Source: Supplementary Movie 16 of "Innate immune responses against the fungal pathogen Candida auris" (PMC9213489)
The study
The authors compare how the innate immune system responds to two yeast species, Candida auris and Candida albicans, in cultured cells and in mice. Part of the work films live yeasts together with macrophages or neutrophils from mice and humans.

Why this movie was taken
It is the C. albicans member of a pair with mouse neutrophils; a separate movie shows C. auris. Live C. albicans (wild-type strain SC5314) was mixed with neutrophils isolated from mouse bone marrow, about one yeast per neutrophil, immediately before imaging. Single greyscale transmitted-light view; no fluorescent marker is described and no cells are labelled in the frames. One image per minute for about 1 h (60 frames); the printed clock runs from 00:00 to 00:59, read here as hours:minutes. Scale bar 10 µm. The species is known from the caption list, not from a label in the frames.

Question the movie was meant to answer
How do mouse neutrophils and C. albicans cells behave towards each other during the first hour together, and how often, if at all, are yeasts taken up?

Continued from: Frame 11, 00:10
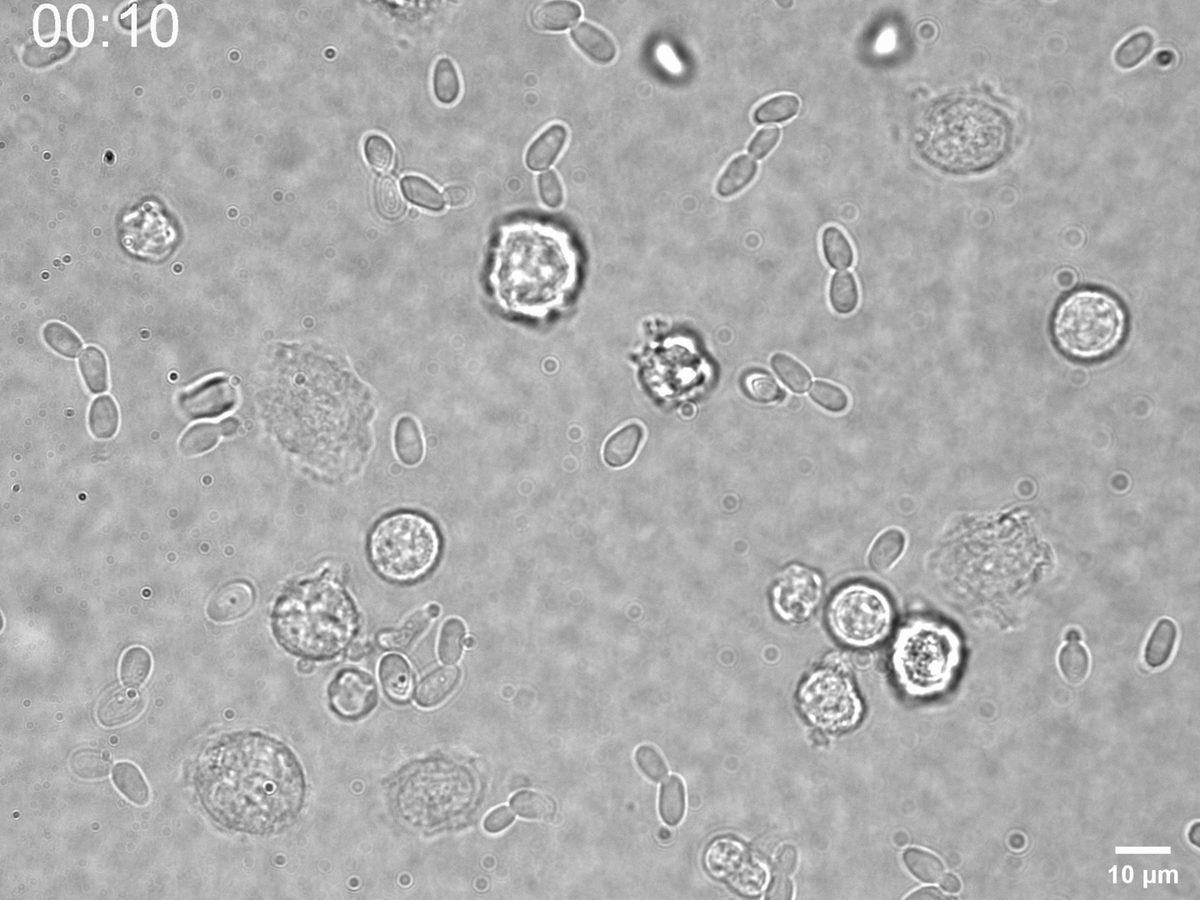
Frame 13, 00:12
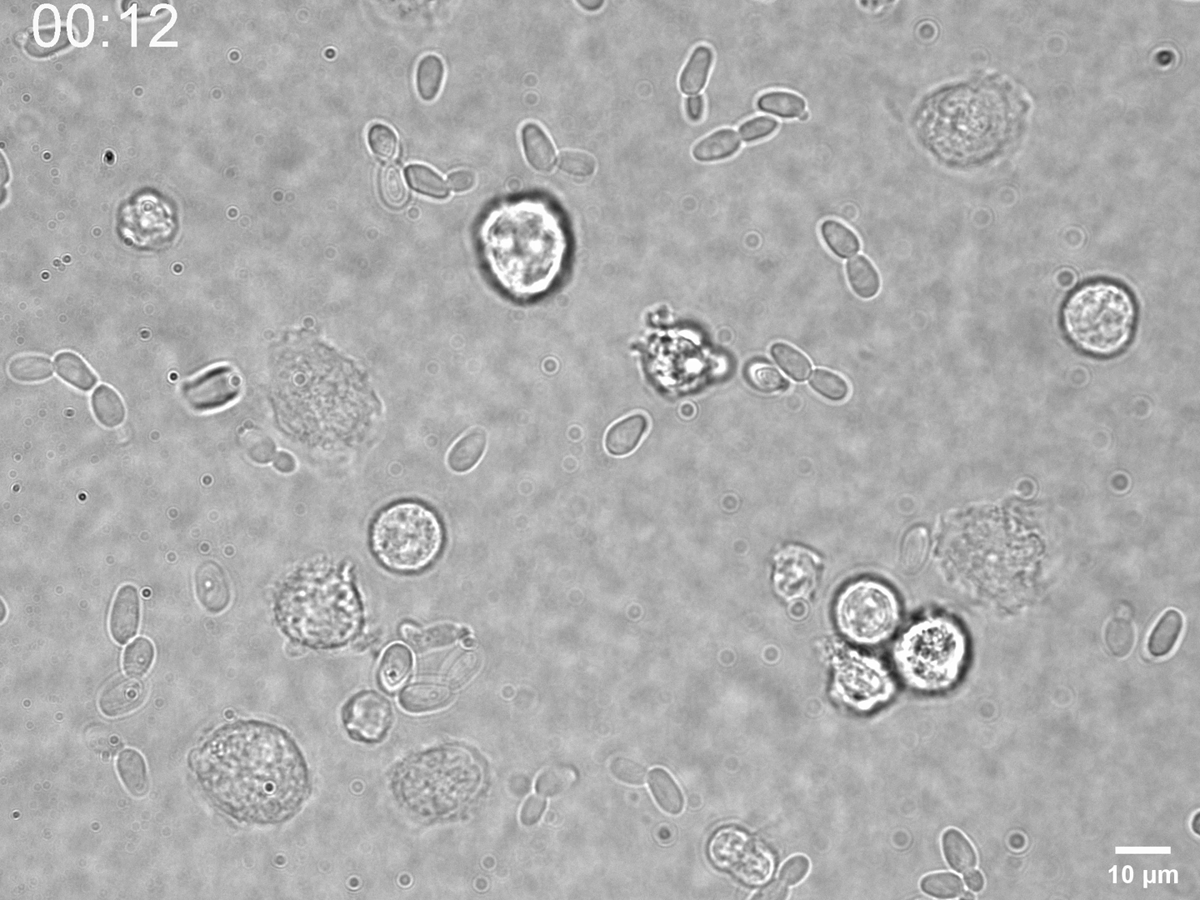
The leukocytes are extending and crawling, but contact with yeast still does not lead to uptake. The knobbly central leukocyte put out a smooth, rounded bulge toward the nearby yeast group at 00:11 and still holds it at 00:12, about 2–3 µm short of the nearest yeast. It could be a pressure-driven bleb or an early actin-rich pseudopod; its direction may be chance, since the body has not advanced.

The lower-right crawler has reached the touching pair, making a three-cell contact group. That fits either wandering or attraction between leukocytes. The small crawler keeps its round shape and shifts by only a few micrometres, while its neighbouring yeast has moved out to about 20 µm, so the two are not firmly joined.

Yeasts now lie against the margins of two flattened leukocytes, but with complete outlines and no cups. A budding pair near the top supports the earlier guess that at least one defocused body was a settling yeast. Clear germ tubes remain absent.

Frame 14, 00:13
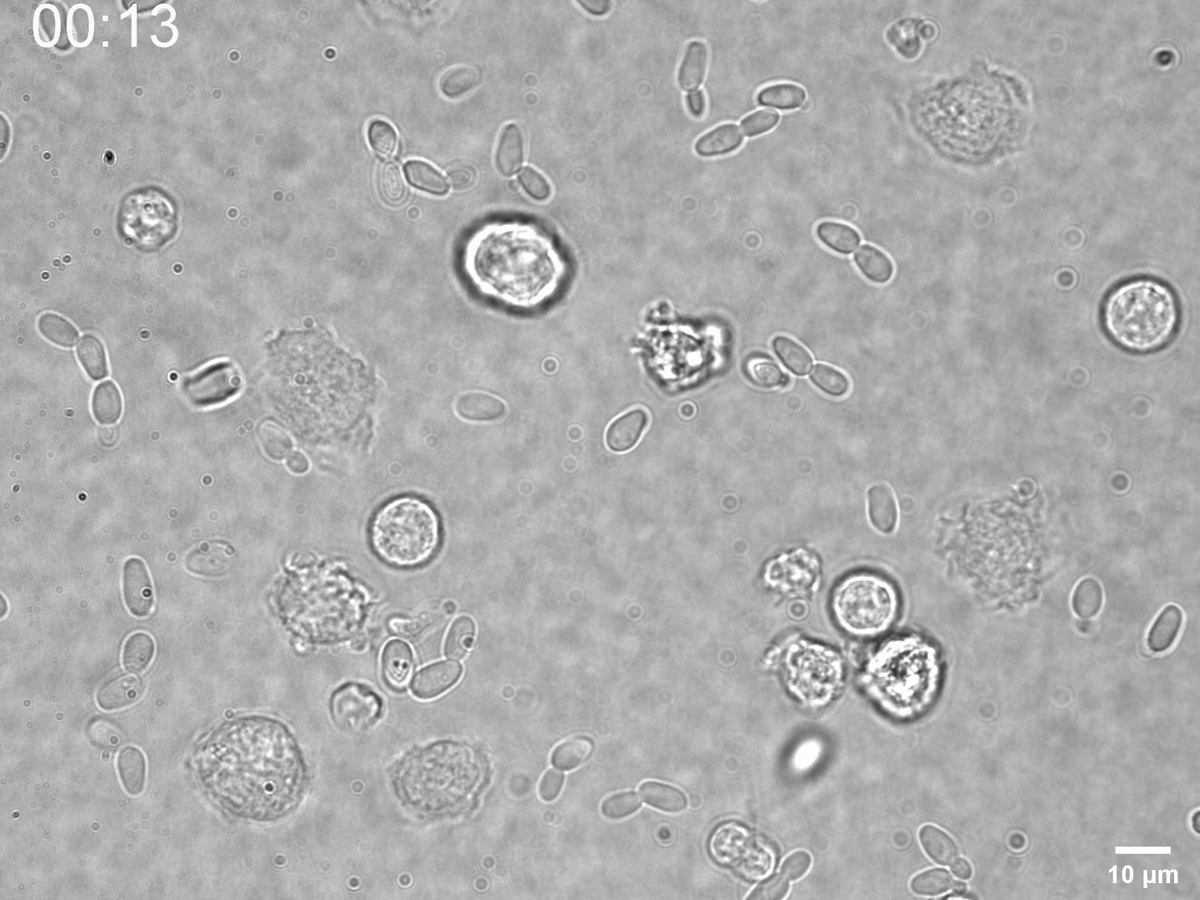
The leukocytes' contacts with each other are proving as short-lived as their contacts with yeast. The lower-right crawler has left the three-cell group, moving about 9 µm in a minute back the way it came. Its knobbly side, which trailed at 00:10, now leads, so it has probably rebuilt its actin front at the former rear. Its darker neighbour, round at 00:12, has become wedge-shaped and shifted about 6 µm, its pointed end facing the departing cell. It may be following or still tethered to it, or simply repolarising.

The yeast at the margin of the right-hand flattened leukocyte now lies free several micrometres away, so that cell had not bound it firmly. A budding pair remains against the left-hand flattened cell, without a cup. The knobbly central cell's bulge has broadened into a blunt lobe without reaching the yeasts.

The right-hand round leukocyte has moved about 7 µm without polarising, so it was probably carried by drift. I see no definite uptake or germ tubes.

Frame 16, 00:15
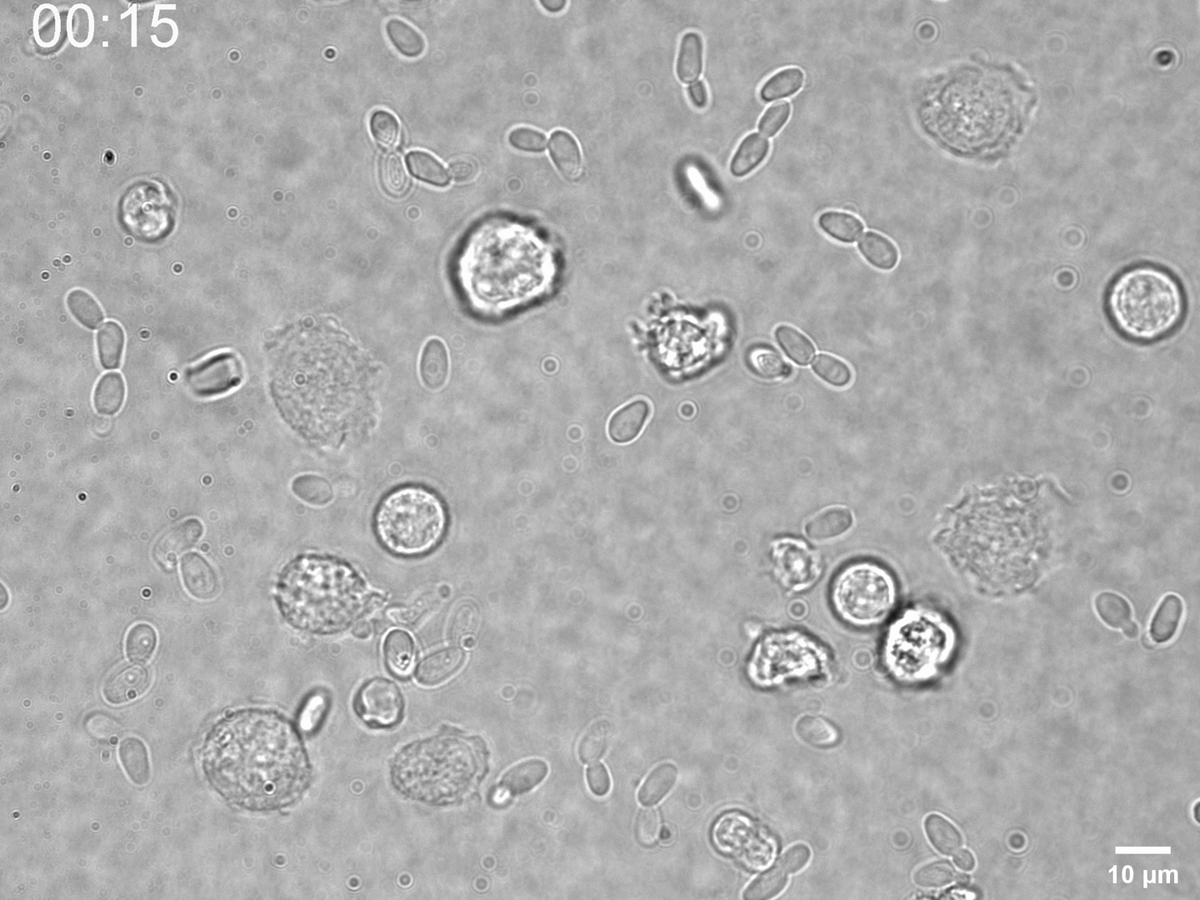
The leukocytes are still polarising and crawling without holding any yeast. The crawler that left the three-cell group stretched out at 00:14, broad end leading and a ragged tail toward its former neighbours, then shortened into a compact, angular body at 00:15. That sequence fits actin-driven extension followed by myosin contraction, for a net advance of only about 4 µm. Its darker neighbour rounded up instead of pursuing it, which weakens the idea of following or tethering.

The large granular cell beside the yeast cluster has smoothed its knobbly edge and drawn out a tapered process toward the cluster. This could be an exploratory pseudopod, but the cell body has hardly advanced.

The budding pair at the left-hand flattened cell has come away, so it was not firmly bound. Settling and drift keep creating new contacts: one tilted yeast now abuts the lower-left spread cell, and another lies against the small crawler. Both outlines remain complete, without cups. I see no definite uptake or germ tubes.

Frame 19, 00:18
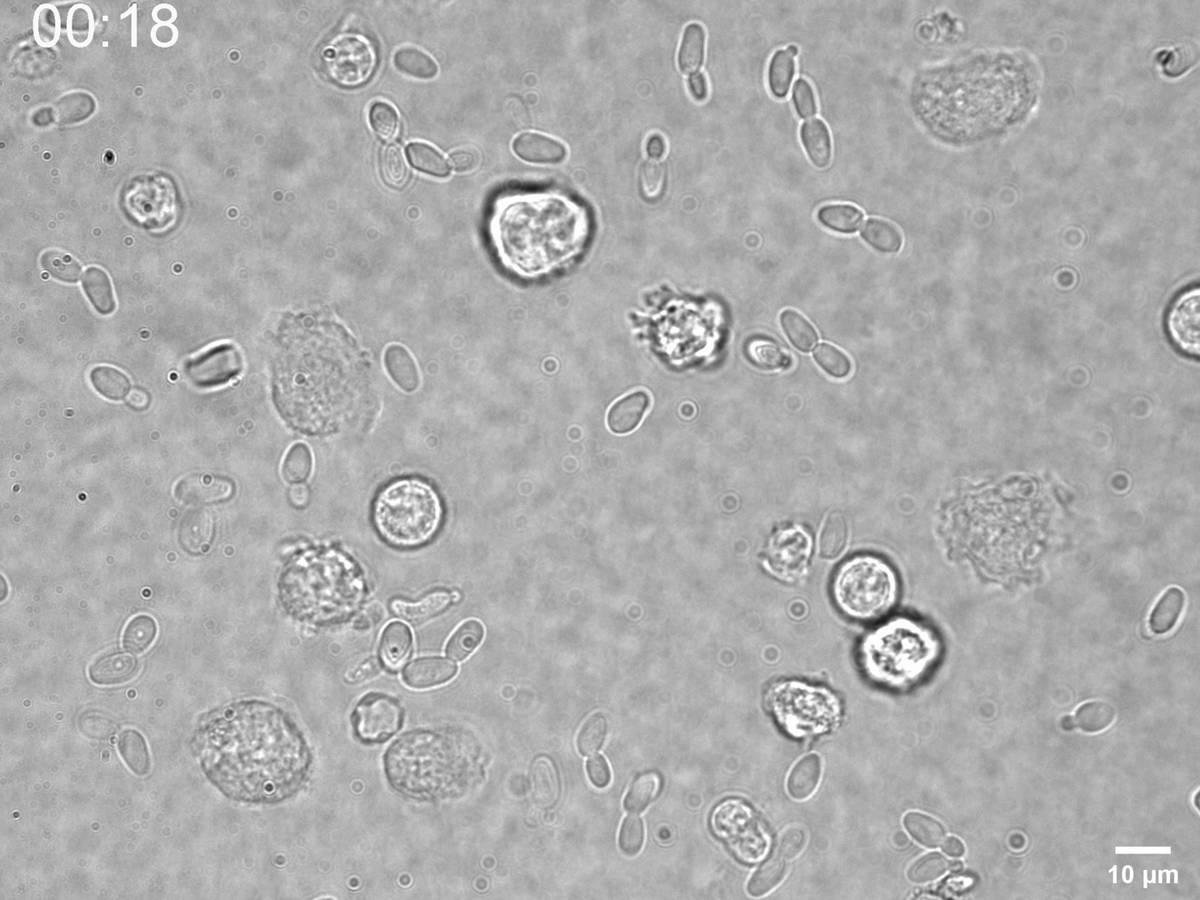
The leukocytes still probe yeasts without committing to them. The lower-right crawler repeated its cycle of stretching and contracting. It moved back about 9–12 µm, reached a free yeast with its elongated end at 00:17, then shortened by 00:18, leaving that yeast whole just beyond its edge. A contracting rear and a briefly extended front would explain this; firm receptor binding or a closing cup would probably have kept the yeast attached.

The large granular cell withdrew its process toward the cluster by 00:17, so this was exploratory rather than the start of a cup. The knobbly cell has stayed put, with unharmed yeasts only micrometres away.

The small crawler's yeast swung away and back, and the one on the lower-left spread cell drifted to the cluster, so neither was held firmly. A faint, bent fungal body of about 13 µm beside the granular cell resembles a germ tube at first glance, but it already had this shape and length at 00:00. It is therefore not an outgrowth made here; a collapsed or dead yeast with a small end body is more likely. I see no definite uptake.

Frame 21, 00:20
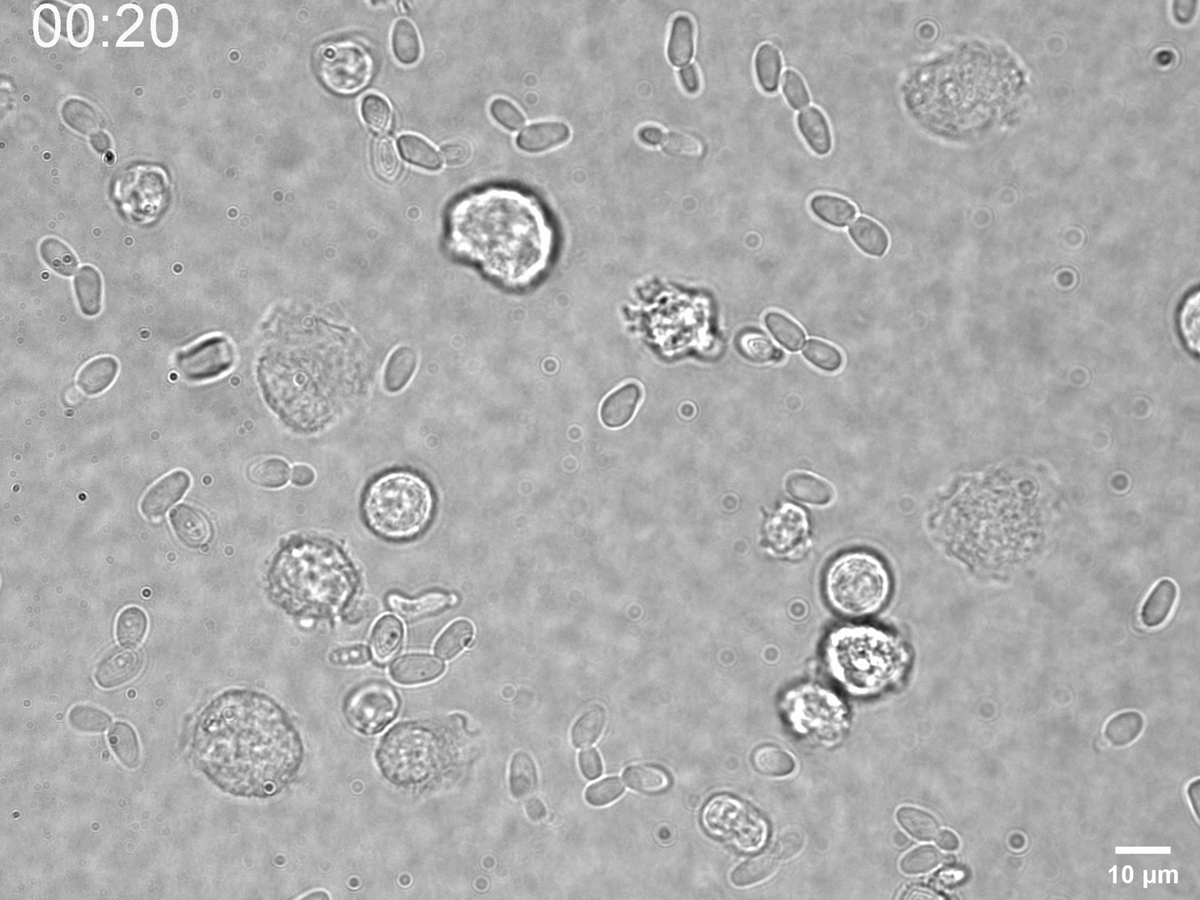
The leukocytes are again moving toward each other rather than capturing yeasts. The lower-right crawler and the darker member of the touching pair each moved about 4–5 µm, both with small knobs on their margins at 00:19, and by 00:20 they had rebuilt the three-cell chain seen at 00:12. Repeated meeting makes leukocyte–leukocyte attraction or adhesion somewhat more plausible, but chance remains possible in such a small area. The yeast at the crawler's edge was left free and has since shifted away.

The large central cell shifted about 4 µm in the last minute and became notched. It has wandered by several micrometres a minute since the start, so it is probably only loosely attached, and the notch is the newer event, suggesting a local protrusion or contraction. The knobbly cell's new bulge now comes very close to the nearest yeast, without a cup. The small crawler's yeast swung off and back against its upper edge, still whole.

The bent fungal body has not lengthened since 00:00, so it is not a growing germ tube. I see no definite uptake.

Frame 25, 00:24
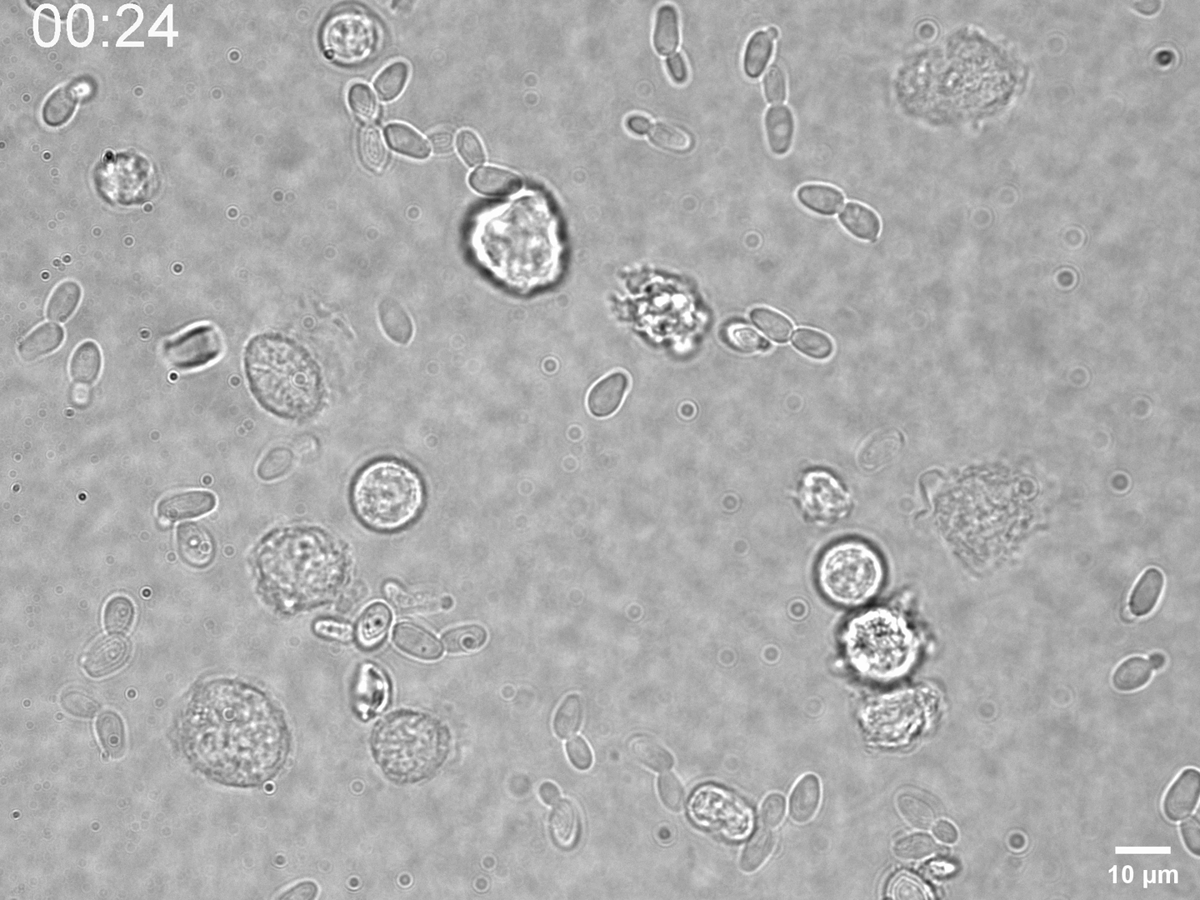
The leukocytes are remodelling their attachment to the substrate and to each other, still without a clear capture. The left-hand flattened cell has drawn its body into a sharp oval of about 14–16 µm, leaving a faint veil on one side. The lower spread cell has lost its side skirt too. Myosin-driven retraction or loss of adhesion would explain this; early injury to the veiled cell cannot be excluded.

The lower-right crawler slid about 18 µm around its darker neighbour's edge, mostly after 00:22, and flattened with ruffles. It stayed in or near contact this time, which modestly favours leukocyte–leukocyte adhesion.

The small crawler's yeast drifted off, and the knobbly cell's bulge turned away from its yeasts. In the last minute the end yeast of a budding chain swung against the narrowed end of the large central cell, but its outline remains visible, without a cup. The disc-like body by the cluster, round and pale at 00:18, has tipped into a narrow, refractile spindle, as an erythrocyte does when seen edge-on. The bent fungal body has still not lengthened.

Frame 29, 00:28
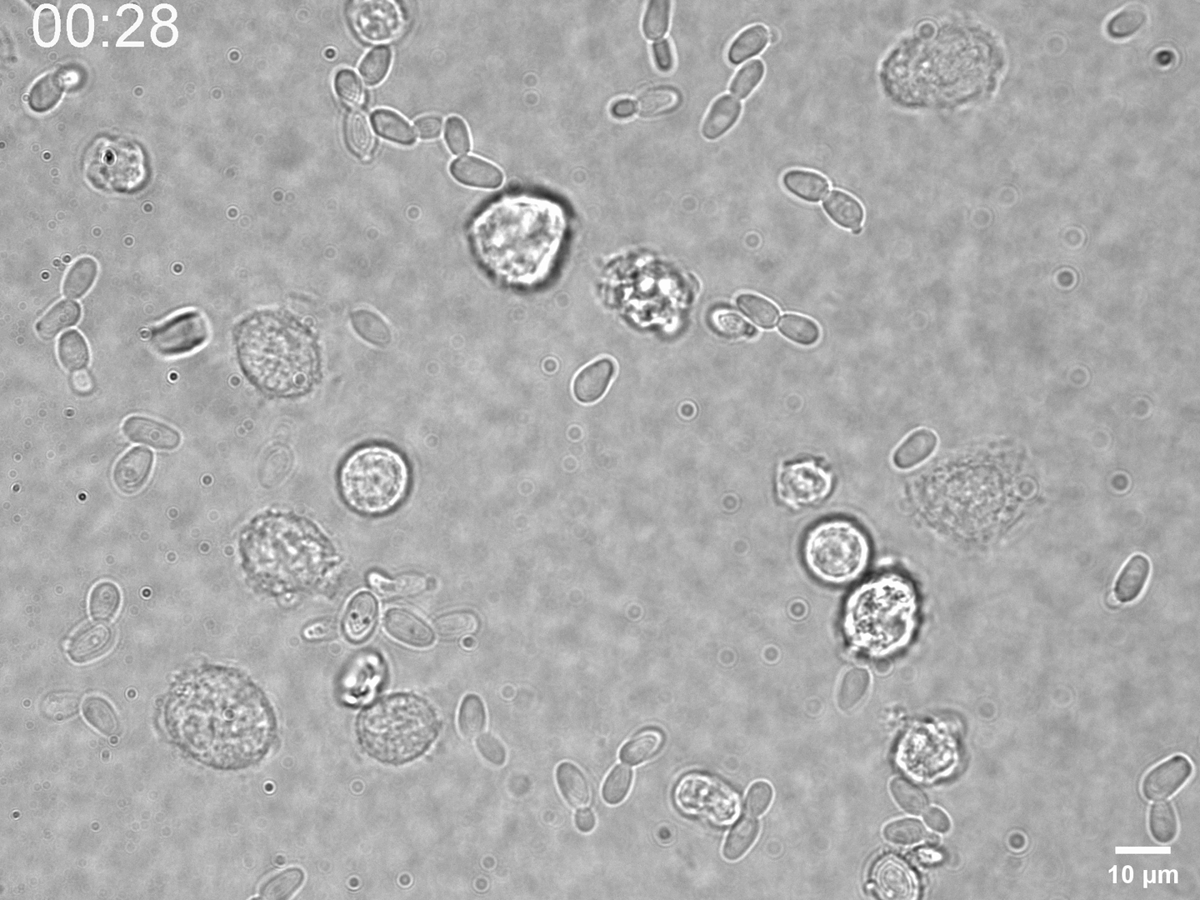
The leukocyte–leukocyte contact broke again, so the adhesion I favoured at 00:24 was reversible. The lower-right crawler had pulled away from its darker neighbour by 00:25, turning from a flattened, ruffled cell into a compact, knobbly one. It then moved about 10 µm relative to neighbouring cells (the whole population also drifted by 2–3 µm) and now lies beside the lower yeast cluster. Rear detachment by myosin contraction probably freed it, but no cup has formed.

The large central cell has lost its notch and narrow end and rounded up, leaving the budding pair intact outside. This favours withdrawal of a protrusion over the start of engulfment. The left-hand cell's veil has faded while its body became rounder and lower in contrast, more consistent with membrane retraction and respreading than with lysis, though viability is untested. The upper-right spread cell has also drawn in, to a smoother oval.

Yeasts keep swinging into new contacts. I see no definite uptake or germ-tube growth.

